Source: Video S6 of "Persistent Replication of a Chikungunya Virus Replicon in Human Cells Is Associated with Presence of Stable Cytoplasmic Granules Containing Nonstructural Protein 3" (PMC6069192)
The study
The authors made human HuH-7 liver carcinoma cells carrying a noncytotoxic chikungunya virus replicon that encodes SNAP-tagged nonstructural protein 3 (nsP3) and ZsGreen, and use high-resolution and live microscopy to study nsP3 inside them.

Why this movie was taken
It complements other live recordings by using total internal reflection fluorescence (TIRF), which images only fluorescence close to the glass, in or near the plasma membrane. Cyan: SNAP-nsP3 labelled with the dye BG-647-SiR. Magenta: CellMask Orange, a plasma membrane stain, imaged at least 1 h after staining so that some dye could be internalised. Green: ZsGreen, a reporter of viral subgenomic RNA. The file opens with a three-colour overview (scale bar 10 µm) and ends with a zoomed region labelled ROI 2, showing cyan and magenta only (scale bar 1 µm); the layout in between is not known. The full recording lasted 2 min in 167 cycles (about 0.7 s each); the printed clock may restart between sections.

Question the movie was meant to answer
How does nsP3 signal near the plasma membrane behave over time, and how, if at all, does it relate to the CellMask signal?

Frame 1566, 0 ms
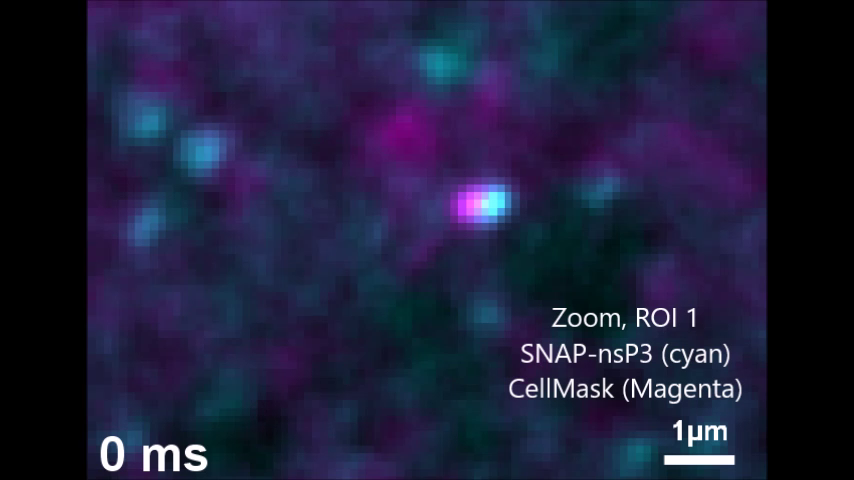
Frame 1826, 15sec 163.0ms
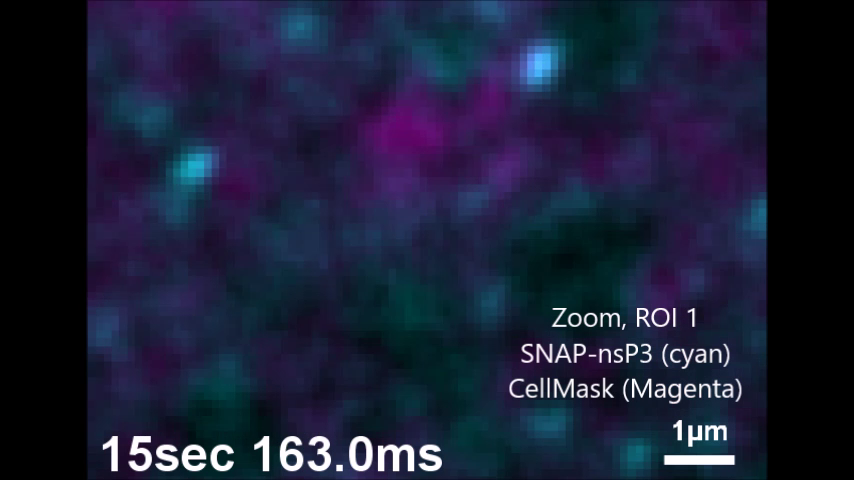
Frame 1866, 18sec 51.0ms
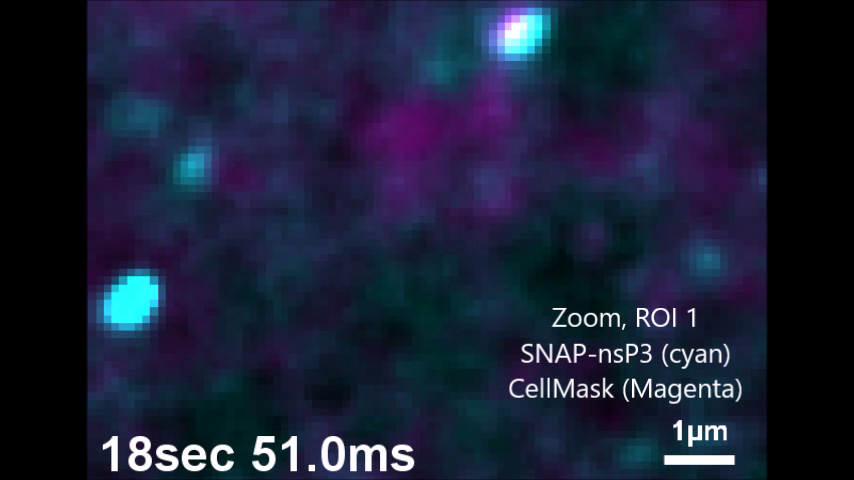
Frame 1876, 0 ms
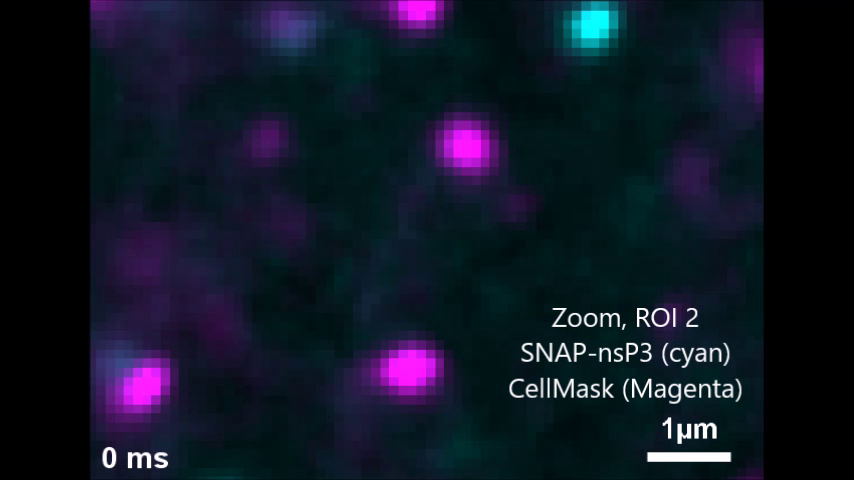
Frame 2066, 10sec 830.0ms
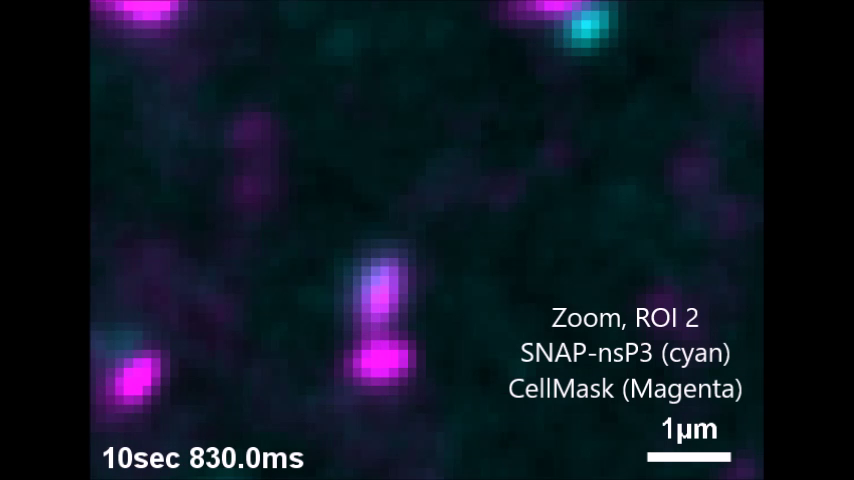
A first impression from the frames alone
NsP3 seems to ride at the rear of its CellMask carrier, as if towed. In ROI 1, nsP3 sits on the side away from the coming run before departure (about 2.2 s) and on the rear side after the outward run (about 5.8 s). It is again at the rear late in the return (about 12.3 s) and during the slow creep (about 18.1 s). The offset therefore reverses when travel reverses. In ROI 2, a different carrier also has CellMask in front and nsP3 behind at about 4.3, 7.9 and 10.8 s. The earlier notes recorded a changing offset but did not relate it to travel direction. A fixed channel misalignment cannot reverse. The notes also found nsP3 leading in the fastest ROI 1 steps, so if exposure order causes that lead, it would oppose the rear position seen here. Inference: the motor engages the membrane and nsP3 is a trailing passenger (hitchhiking granule, or nsP3 in a rear membrane domain) that swings round at reversals. Few time points and offsets near the resolution limit keep this tentative.

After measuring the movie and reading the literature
Does viral nsP3 trail its moving membrane carrier?
In two moving spots a viral protein and a membrane dye sit about 0.1-0.3 micrometres apart, but the protein was at the rear in only 11 of 21 moving time points, so the idea that it is towed behind is not shown and cannot be settled from this movie.

The towing claim is not established. nsP3 is at the rear in 11 of 21 moving cycles from two carriers: 4 of 13 in ROI 1, 7 of 8 in ROI 2. The deciding facts, exposure order and bead registration, are not in the movie or the passages of the paper I read.

What is seen: in both zooms, nsP3 and CellMask travel together but are not concentric. In ROI 1 the gap remains at rest, roughly 110-280 nm, and its direction drifts without travel. That part of the first reader's note stands, and the named time points mostly measure as described. They are a selection. In between, nsP3 leads in the outward step (+267 nm at 4.3 s) and through most of the return (+559 nm at 7.9 s).

The central argument was that the offset reverses with travel. At the ROI 1 reversal it does not: nsP3 stays on the upper side before the outward run, after it, and on departure for the return. The 5.8 s frame counted as rear for the outward run is front for the return. The later change of side, at 12.3 s, lasts one cycle.

One camera took three colours in each 0.72 s cycle, so exposures were probably successive; the order is not stated. A free fit finds a delay of 0.247 s together with a trailing term of -168 nm, and an assumed 0.241 s makes 17 of 21 moving cycles trail. This favours towing. But without correction the trailing term is +12 nm (p = 0.48), and simulated data with neither delay nor order, corrected by the same 0.241 s, give -164 +/- 32 nm. The correction could therefore make the effect, and it also widens the ROI 1 offsets.

Rests avoid this problem but are few. nsP3 is on the rear side of the arrival in 3 of 3 clean rests, including one on track 6, but on the rear side of the next departure in 1 of 3. Wider searches added no carriers: co-moving pairs are at chance, and most running nsP3 spots show no CellMask. The other movies have no membrane stain.

The paper reports and figures the cotrafficking, without the geometry. Granules hitchhiking on organelles are known; in a fungus, a hitchhiking pair showed an offset at rest and no leading bias in runs. What remains here is a small case of that kind: two carriers with a real-looking side-by-side offset, and an undecided order.

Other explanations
1. Towing, nsP3 trailing and swinging round after reversals (about 20%). For: arrival-rear at rest 3 of 3; ROI 2 rear 7 of 8; ROI 1 rear 9 of 13 after an assumed 0.241 s shift. Against: raw ROI 1 rear only 4 of 13; no flip at the ROI 1 reversal; departure-rear 1 of 3; result depends on an unknown delay; both zooms chosen by the authors.

2. Channel misalignment alone (about 8%). For: many offsets, including track 6 at rest, point upwards in the image; no beads. Against: mean x offset is +82 nm in ROI 1 and -87 nm in ROI 2, y changes sign within ROI 1, whole-field correlation peaks at 0,0 px (weak, because display colours leak between channels).

3. Chance passage of unrelated spots (about 5%). For: moving pairs across the field are at chance, 21 against 20-31 with one channel shifted. Against: the ROI 1 pair goes out and back together for 18 s.

4. Exposure delay as the only cause: does not explain offsets at rest.

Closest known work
Nearest: PMC9882315 (opened, passages): in Aspergillus, Woronin bodies hitchhike; no obvious leading or trailing bias during runs, yet offset and polarized when stationary; PxdA seen switching from leading to following. Same question and a similar outcome; different organism and cargo.
PMC6890474 (opened, passages): G3BP1 RNA granules co-traffic with lysosomes via ANXA11. Same kind of transport; uninfected cells; no front-rear order in the passages returned.
PMC6069192 (source, opened): same carriers and cotrafficking, no geometry.
PMC3984138 (opened, passages): non-simultaneous imaging and channel shift distort vesicle association. Same confounder.
PMC5515888 (opened, passages): earlier SNAP-nsP3 paper, hourly imaging, no carrier geometry found.
PMC5176036 (not opened; search opening only): early endosomes in fungal peroxisome motility.
Left as new: only the measured side-by-side offset of nsP3 and CellMask in 2 carriers.

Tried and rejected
Automated co-moving pairs in the overview: at chance, and no consistent along-path sign by speed. Direction-aligned CellMask average around 48 running nsP3 points in 23 tracks: central value 0.9, SE 1.6, no clear peak; signal near the spot in 8 against 6 at another time. So most running nsP3 spots had no detectable CellMask. On track 6 while running, CellMask often lay behind nsP3 (opposite to towing), but stationary CellMask spots lie on that path, so it was not counted. Long following of tracks 5 and 6 locked on to neighbours or gave dim, scattered offsets and was discarded. Background registration in the ROI 1 zoom gave an implausible 0.58 um peak. ROI 1 14.4-15.9 s excluded: CellMask dim, fit and centroid disagree.

